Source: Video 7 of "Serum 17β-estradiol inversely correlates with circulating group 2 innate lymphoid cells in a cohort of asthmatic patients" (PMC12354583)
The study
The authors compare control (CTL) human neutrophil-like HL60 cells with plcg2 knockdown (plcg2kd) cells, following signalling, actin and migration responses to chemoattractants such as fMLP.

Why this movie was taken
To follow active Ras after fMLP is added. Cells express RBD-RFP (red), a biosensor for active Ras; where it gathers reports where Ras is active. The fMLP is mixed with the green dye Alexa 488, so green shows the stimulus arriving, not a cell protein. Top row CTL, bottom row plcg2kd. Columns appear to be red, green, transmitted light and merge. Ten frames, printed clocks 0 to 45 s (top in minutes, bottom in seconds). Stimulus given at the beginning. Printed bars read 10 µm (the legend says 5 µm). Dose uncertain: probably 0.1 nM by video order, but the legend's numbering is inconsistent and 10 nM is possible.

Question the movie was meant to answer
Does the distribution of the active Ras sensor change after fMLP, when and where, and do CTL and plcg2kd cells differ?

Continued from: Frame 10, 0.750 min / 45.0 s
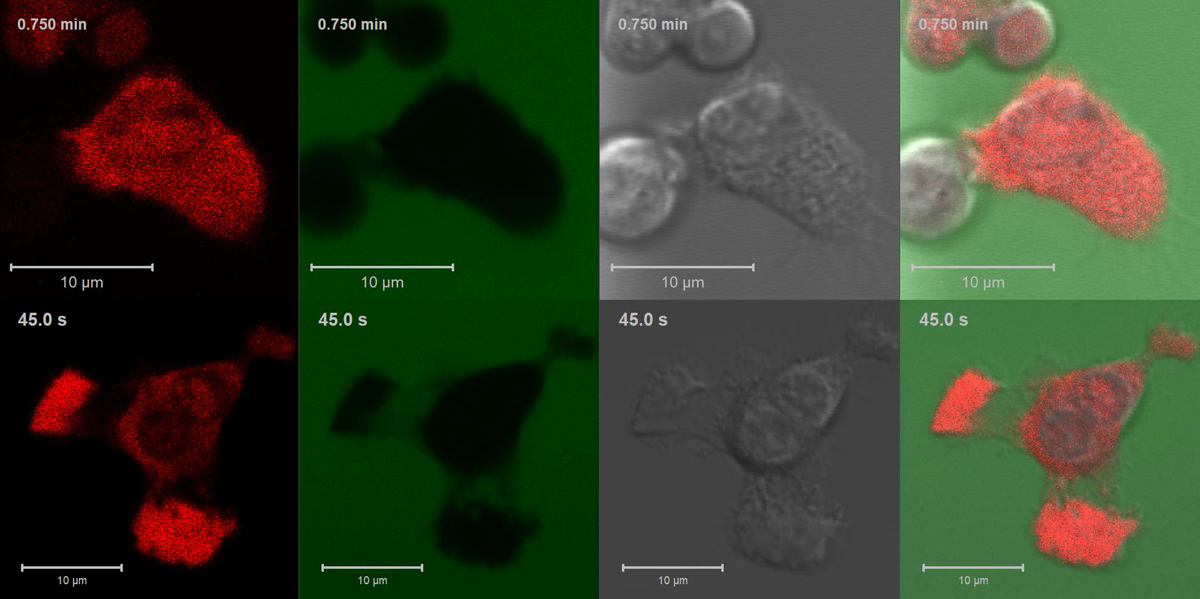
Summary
In neutrophils, fMLP receptors act through Gβγ to switch on Ras at the membrane. Ras-GTP recruits RBD-RFP and supports PI3K and actin-driven protrusion, while RasGAPs limit it. PLCγ2 produces DAG and calcium signals that can influence both sides.

At 0 s both cells held mostly cytoplasmic sensor. fMLP reached the knockdown field at about 5 s and both fields by 10 s, when neither cell showed clear recruitment and focus had shifted above the knockdown lamella. From 15 to 20 s the knockdown sensor in the outer lamella rose to about 1.5 and then 2 times the level around the larger nucleus, from about 0.4 at baseline, and part of the margin spread by 1 to 2 µm. The band became lobed at 25 s and split into patches by 30 to 35 s, as the edge between them began to withdraw. Most patches left the section at 40 s. At 45 s two sensor-rich fronts had advanced about 1 to 2.5 µm beyond their 35 s positions, lamella between them had gone, and the nuclei had moved about 2 µm since 20 s, away from the sensor-poor process. Ras therefore probably stayed active in the fronts as the cell began to move. The control cell withdrew its upper projection, curved and extended small irregular lobes, while its sensor stayed diffuse.

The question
The movie answers partly. In the knockdown cell the sensor distribution does change: it is enriched at the lamella from 15 s, within about 10 s of fMLP arriving, and persists in two fronts to 45 s. The 0, 20, 25, 35 and 45 s frames show this best. The cell body excludes dye at least as fully as the fronts yet stays dimmer, so thickness alone is a poor explanation. The control shows no sustained enrichment: its edge never exceeds its interior by more than about 6%. In the companion movie, probably at the higher dose, a control cell forms a clear rim within about 10 s of dye arrival, so the sensor can report recruitment in control cells; weak or brief recruitment could still be missed here. The cells therefore differ, consistent with PLCγ2 restraining Ras, possibly through calcium-dependent CAPRI, whose knockdown makes neutrophil-like cells more sensitive to weak stimuli [PMC9630474]. One main cell per genotype, different starting shapes, focus shifts, uncertain dose and no membrane or cytosolic reference leave cause unproven.

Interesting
1. The knockdown cell concentrates sensor in two fronts but not in the process beyond its smaller nucleus (25 to 45 s), and its nuclei move away from that process. Ras may be excluded from a trailing end. Confidence is moderate. Co-imaging RBD with a membrane marker, an inert cytosolic protein and a rear marker such as myosin II would test it.

2. The continuous lamellar band becomes two fronts that advance in different directions while the lamella between them withdraws, leaving sensor-poor connections. Local Ras-actin feedback may let several fronts coexist when inhibition is weak. Confidence is moderate for the separation, because transmitted light and dye agree on it, and low for the cause. Fast volumetric imaging of RBD and F-actin, with latrunculin or PI3K inhibition, would separate signalling from remodelling.

3. The knockdown cell has two round nuclei inside one dye-free outline, suggesting a binucleate cell, perhaps from failed division, or two tightly joined cells. Confidence is moderate for binucleate and very low for any link to PLCγ2. Membrane and DNA staining, with counts in both genotypes and a rescue line, would decide.

